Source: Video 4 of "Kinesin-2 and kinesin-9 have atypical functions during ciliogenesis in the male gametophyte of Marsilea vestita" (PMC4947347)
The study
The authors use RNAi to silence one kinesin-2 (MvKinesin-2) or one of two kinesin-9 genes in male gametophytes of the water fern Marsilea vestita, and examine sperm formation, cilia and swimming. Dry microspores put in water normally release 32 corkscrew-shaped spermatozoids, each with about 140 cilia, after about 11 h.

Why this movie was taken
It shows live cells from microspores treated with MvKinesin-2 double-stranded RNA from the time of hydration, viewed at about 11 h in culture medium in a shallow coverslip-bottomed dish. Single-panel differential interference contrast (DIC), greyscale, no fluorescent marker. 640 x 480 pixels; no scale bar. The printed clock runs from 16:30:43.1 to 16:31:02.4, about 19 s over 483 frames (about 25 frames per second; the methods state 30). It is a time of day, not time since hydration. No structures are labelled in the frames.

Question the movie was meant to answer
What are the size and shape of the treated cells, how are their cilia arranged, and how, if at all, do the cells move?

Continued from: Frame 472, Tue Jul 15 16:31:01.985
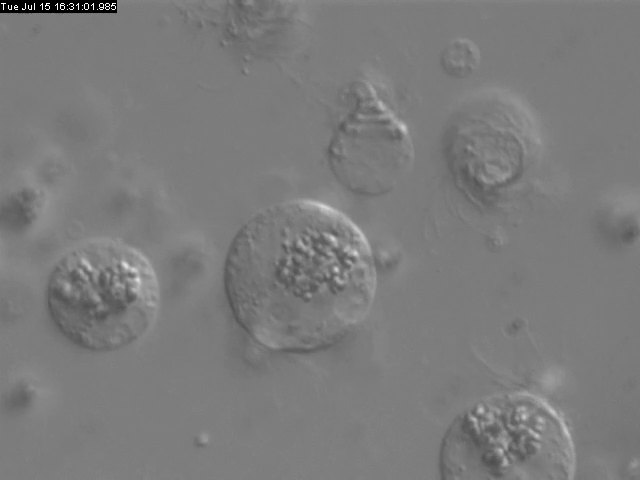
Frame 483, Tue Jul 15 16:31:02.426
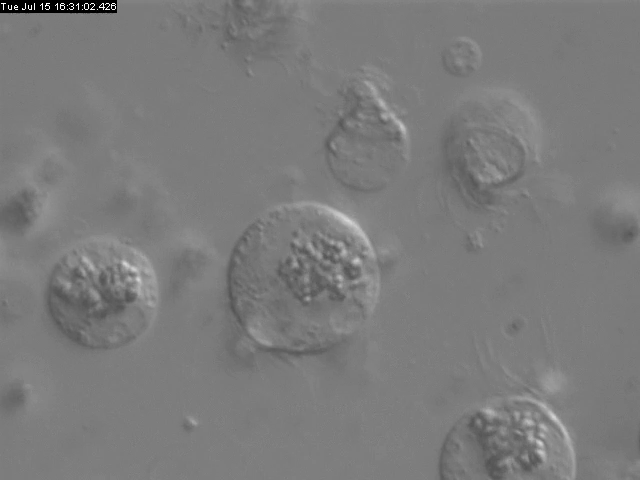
The treated sperm end the movie much as they have behaved throughout: their cilia apparently generate force, but it produces turning and stirring with little swimming. In 0.4 s the large sphere turns another 10° or so the same way, its vacuole-like area and marginal bump moving together while its centre shifts only about 2% of a diameter. The particle below follows almost the same arc, supporting fluid swept around by rotation.

The coiled cell still creeps coil-first, but by only about 4% of its width, so its recent headway was not sustained. Filaments form a hood around its tip, with round cytoplasm still behind.

The end-on coil stays in place while its cilia splay differently, and a free particle beside them drifts roughly a quarter of that cell's width toward the sphere, probably in a ciliary current. The lower cell's cilia reach about half its diameter and shift from curved to more upright, partly perhaps through refocusing. MvKinesin-2 silencing here thus leaves coils and long cilia, on bulky, poorly propelled cells.

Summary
*Marsilea* spermatids normally reshape into a ciliated coil while most cytoplasm is set apart in a round vesicle. In these MvKinesin-2-dsRNA-treated cells, coils and cilia form but sit on round, often large cells. At 16:30:43 one cell already carries stacked gyres with cilia. By 16:30:53.7 its coil is a cone on a round body, a neighbour shows nested turns end-on, and the large plastid-filled sphere bears a short ridged stack. The large sphere turns in one sense throughout, about 300° in 19 s, usually near 15–20° per second. From 16:30:49.2 to 16:30:58.1 its stack travels about 150°, while the cell's centre stays almost in place and its contents rotate with it. Turning slows to about 8° per second around 16:30:54–55, recovers, and nearly stalls from about 16:30:58.5 to 16:30:59.5 before resuming. The end-on cell spins about its coil axis at roughly 20–30° per second whenever its surface can be followed. Cilia probably supply both torques, though no full beat is resolved. The lower cell enters coil-first from about 16:30:48.3 and moves nearly one diameter by 16:30:55.3. The coiled cell slides more than half its width along the sphere by 16:30:59.8, then partly returns coil-first. The other granular sphere neither turns nor swims.

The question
The movie answers partly. The treated cells are rounded and variable in size: the large sphere is about 1.6 times as wide as the end-on cell (16:30:49.2), but no scale bar gives absolute size. Coils and cilia are concentrated on one face or end (16:30:53.7, 16:30:58.1, 16:31:02.4). Refocusing and overlap prevent counting cilia or judging their spacing. Two cells turn in place, the lower one translates slowly and the coiled one creeps. In the authors' untreated movie (Video 2) a sperm also spins in place and also has a round, granule-bearing body behind a narrow coil, so neither feature is itself a defect. That sperm's appearance recurs about every 0.64 s, or about 1.6 turns per second if each recurrence is one turn, roughly twenty times faster than here. The treated cells differ more clearly in slow turning and in the size range. One movie of each kind, without knockdown data here, cannot attribute these differences to kinesin-2 loss, nor exclude swelling.

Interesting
First, long cilia persist: those near the lower cell reach about half its diameter (16:31:02.4). Residual kinesin-2, or assembly not needing it, could explain this. I am confident they are long, not why. Measuring kinesin-2 protein, ciliary length and ultrastructure in treated and control cells would test it.

Second, the large sphere and the end-on cell both turn, one with its coil sweeping round the margin, the other about its coil axis, while a granular neighbour does not. An off-centre coil on bulk cytoplasm may give torque and little thrust. Rotation is well supported; its cause is probable. High-speed imaging at fixed focus, tracer beads and a reversible dynein inhibitor could test this.

Third, the large sphere may hold more than one coil: besides its ridged stack it has a pointed projection that turns with it (from 16:30:55.7) and nested arcs beside that (16:30:58.3 to 16:30:59.6). Two coils in one oversized cell would fit missed division, but a single long coil, vacuole folds, failed cytoplasmic sorting or swelling could also contribute. I am sure of the size range, unsure of the cause. DNA and centrin staining would count nuclei and coils; a starch stain would identify the granules; changing osmolarity would test swelling.

